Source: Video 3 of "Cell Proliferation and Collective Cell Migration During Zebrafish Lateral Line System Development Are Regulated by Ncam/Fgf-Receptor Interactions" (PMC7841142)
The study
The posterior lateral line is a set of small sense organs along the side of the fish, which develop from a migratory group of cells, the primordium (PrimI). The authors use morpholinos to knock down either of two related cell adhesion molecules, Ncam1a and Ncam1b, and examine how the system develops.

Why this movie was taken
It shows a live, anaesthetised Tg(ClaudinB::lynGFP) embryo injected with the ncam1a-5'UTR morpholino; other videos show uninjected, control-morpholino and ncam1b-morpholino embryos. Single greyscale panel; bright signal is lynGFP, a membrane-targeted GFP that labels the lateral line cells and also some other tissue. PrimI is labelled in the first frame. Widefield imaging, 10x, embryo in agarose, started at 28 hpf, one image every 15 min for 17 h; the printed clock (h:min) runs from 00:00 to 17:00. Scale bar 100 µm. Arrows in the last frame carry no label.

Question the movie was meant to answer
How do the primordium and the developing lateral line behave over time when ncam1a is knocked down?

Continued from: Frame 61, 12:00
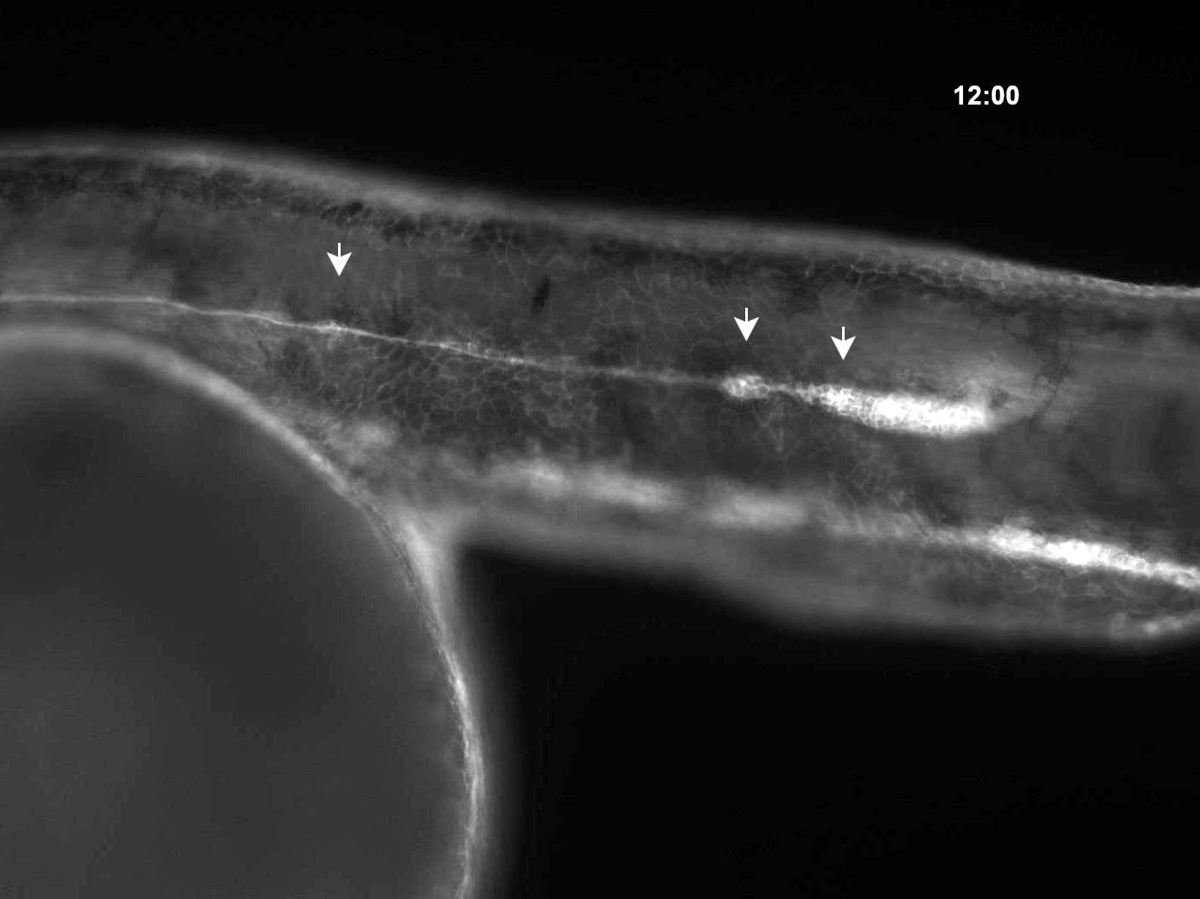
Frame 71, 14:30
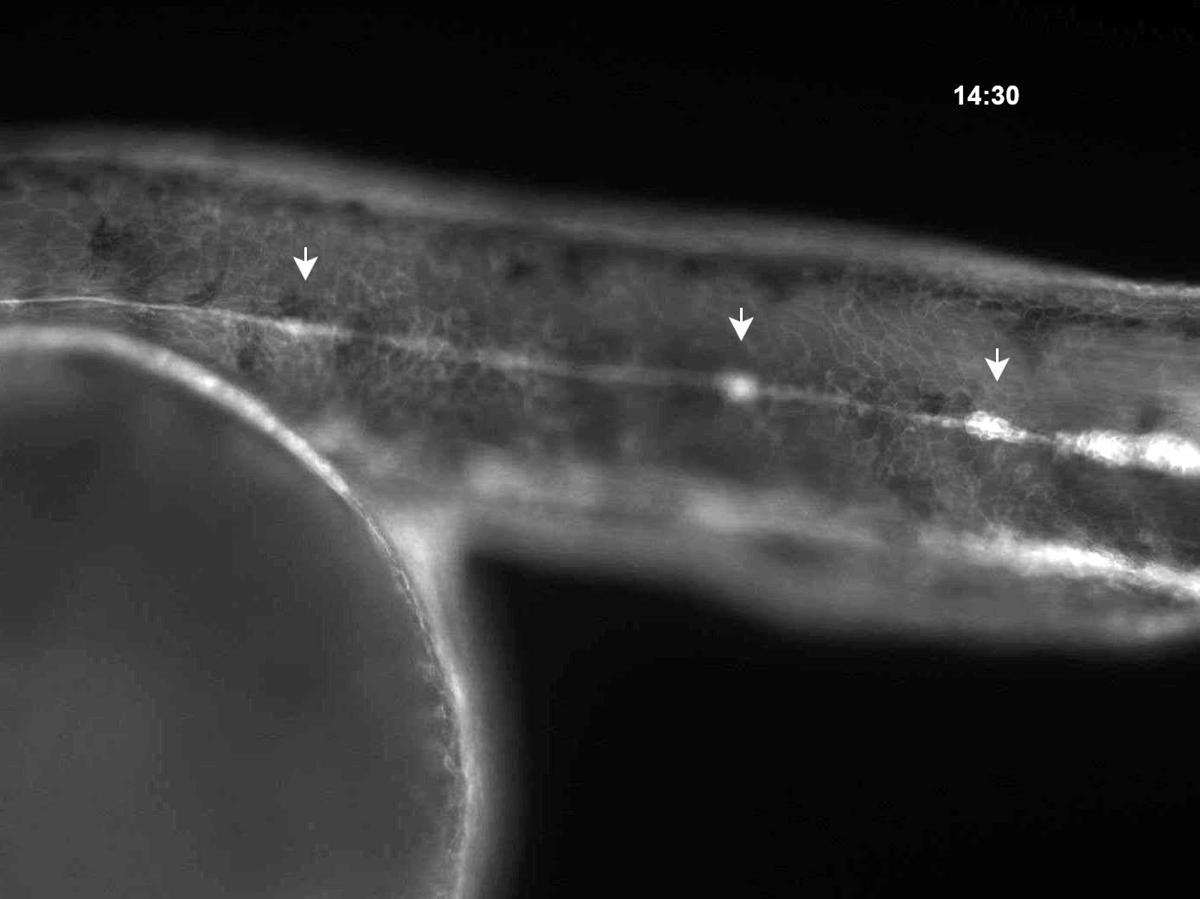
PrimI completes its second deposition and almost finishes a third while migrating tailward with little change of pace. The second cluster creeps a little farther, then stops by about 13:15 as a small compact knot. Its later slight headward shift is shared with the first knot, so it is probably trunk drift.

The third group still merges broadly with PrimI at 12:45, pinches off at a neck by 13:15, then moves at roughly half PrimI's pace and slower still by 14:30, joined only by a thin strand. It looks larger than the second knot but is not yet at rest. Its distance tailward of the second knot has more than doubled, from about 80 to about 190 µm, because it kept travelling after the second knot slowed; spacing between organs is therefore set by where each group finally stops, not by where its neck first appears.

A waist at PrimI's rear now suggests another proneuromast forming. The front holds its course along the same line until it reaches the edge of view, so guidance appears intact in this stretch. Serial release therefore continues after ncam1a knockdown, probably through gradual loss of motility in rear cells. With the front now leaving view, PrimI's remaining size cannot be judged.

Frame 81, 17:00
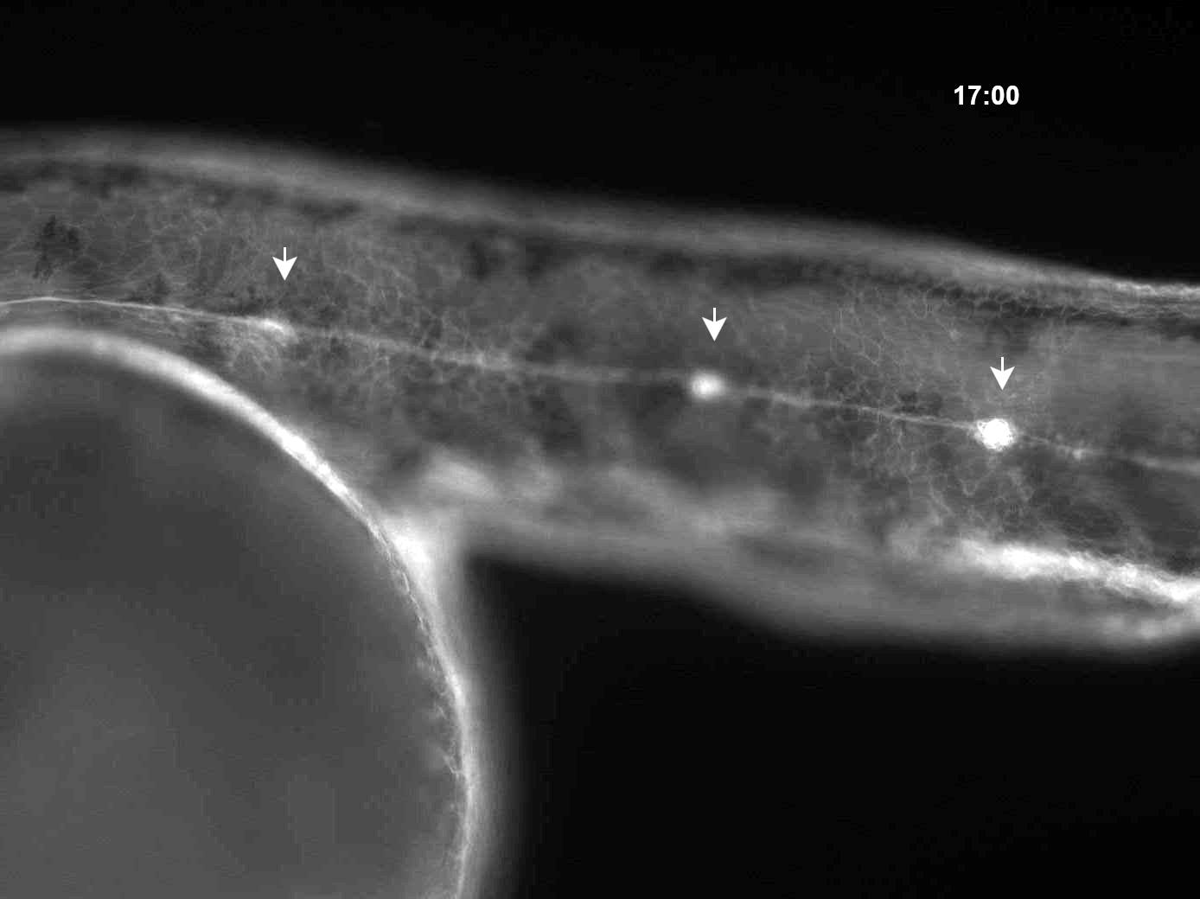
The third proneuromast finishes its release and rounds up as PrimI migrates out of view. Measured against the second knot, the third cluster keeps creeping tailward until about 16:15, then holds its spacing; its slight headward shift afterwards is shared by the older knots and is therefore trunk drift. It changes from an elongated group into a compact round knot, larger than the first two. Its cells have probably tightened their contacts as motility fell, perhaps as a rosette, though no apical centre is resolved.

PrimI's rear slows between about 15:45 and 16:30 before leaving view by 17:00. This may be the fourth group lagging, but its deposition is not seen. A continuous thin strand remains, with a small swelling, probably interneuromast cells.

Under ncam1a knockdown, this embryo's PrimI therefore migrates cohesively and deposits three joined clusters, the first barely a thickening. Their gaps, about 340 and then 230 µm, are unequal, but that is not a sign of damage: normal embryos average 7.6 somites from L1 to L2 and 5.2 from L2 to L3 (PMC1847803), and the control-morpholino embryo's gaps also shorten tailward. Whether the small first cluster and its late release reflect ncam1a loss needs many embryos.

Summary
PrimI is a migrating epithelium that builds the lateral line by crawling tailward and shedding rear cells. In other work on normal embryos, Cxcl12a guides its leaders and FGF organises trailing rosettes; neither was labelled here. Under ncam1a knockdown, PrimI starts compact, trailing a strand toward the presumptive ganglion, and by 02:45 has moved tailward intact with a narrow front extension. The front repeatedly extends and then blunts as the body catches up, probably as leaders protrude and followers close up.

The first trailing cluster is set off by a neck by 05:15, creeps behind PrimI while dwindling, and settles by about 09:30 as a few cells. A second narrows off from 10:00 and stops by 13:15. A third pinches off around 13:15, holds its spacing from about 16:15 and rounds up. Release is therefore gradual, probably as rear cells lose motility while the strand still joins them. By 17:00 three clusters lie along a continuous strand, probably interneuromast cells with axons or glia, and PrimI has left view.

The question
The movie answers partly. It clearly shows that, in this embryo, PrimI stays cohesive, keeps its course and deposits three joined clusters (00:00, 02:45, 07:45, 12:00, 17:00). Beside the study's uninjected and control-morpholino embryos, much of this looks ordinary: their clusters also creep for hours before stopping, their PrimI moves at a similar overall pace (roughly 20–65 µm/h in the control-morpholino embryo and 65–80 in the uninjected one, against 40–65 here), and unequal gaps are normal (7.6 then 5.2 somites, PMC1847803; about 340 then 230 µm here). Two features differ. Release of the first cluster is marked at 05:00, not 00:45 as in the control-morpholino embryo, although PrimI started no farther back; it settles near 37–38 hpf, whereas normal embryos can already have L2 and L3 at 32 hpf (PMC1847803). That cluster is also thin, still barely a thickening at 17:00, whereas the control-morpholino embryo's first is plump. The uninjected embryo has a small, strung-out cluster too, so single embryos cannot assign the difference to ncam1a. The movie cannot settle final neuromast number, later migration, nerve or glia, or whether the knockdown worked; replicates and proof of knockdown are needed.

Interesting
The first cluster stays a flat thickening while the second is a compact knot and the third a larger one (17:00). The control-morpholino embryo shows no such order, its first cluster being the largest. Late release, with cells lost to the strand, or normal variation could explain this; focus and saturation also affect apparent size. Nuclear labelling and an apical rosette marker in many embryos would test it.

Each cluster keeps travelling after its neck forms, the first for about four hours. Control clusters do the same for about three to four hours, so this belongs to normal deposition, although the first one here travels farther, about 105 µm against 65–75. It could be towed through the strand or migrate by itself. The movement is well supported, the mechanism open. Laser-cutting the strand would separate these: a towed cluster should stop at once.

PrimI seems to speed up early, from roughly 45 µm/h before 02:45 to about 60 µm/h from 03:00 to 12:00, whereas neither control embryo accelerates. The rise precedes the first shedding, so a lighter load cannot start it; recovery from a delay as morpholino dilutes, or warming, could. I am only moderately confident, because the field was re-aimed at 03:00 and shape changes blur the measurement. Temperature-controlled imaging of stable ncam1a mutants, with tracked nuclei, would test it.

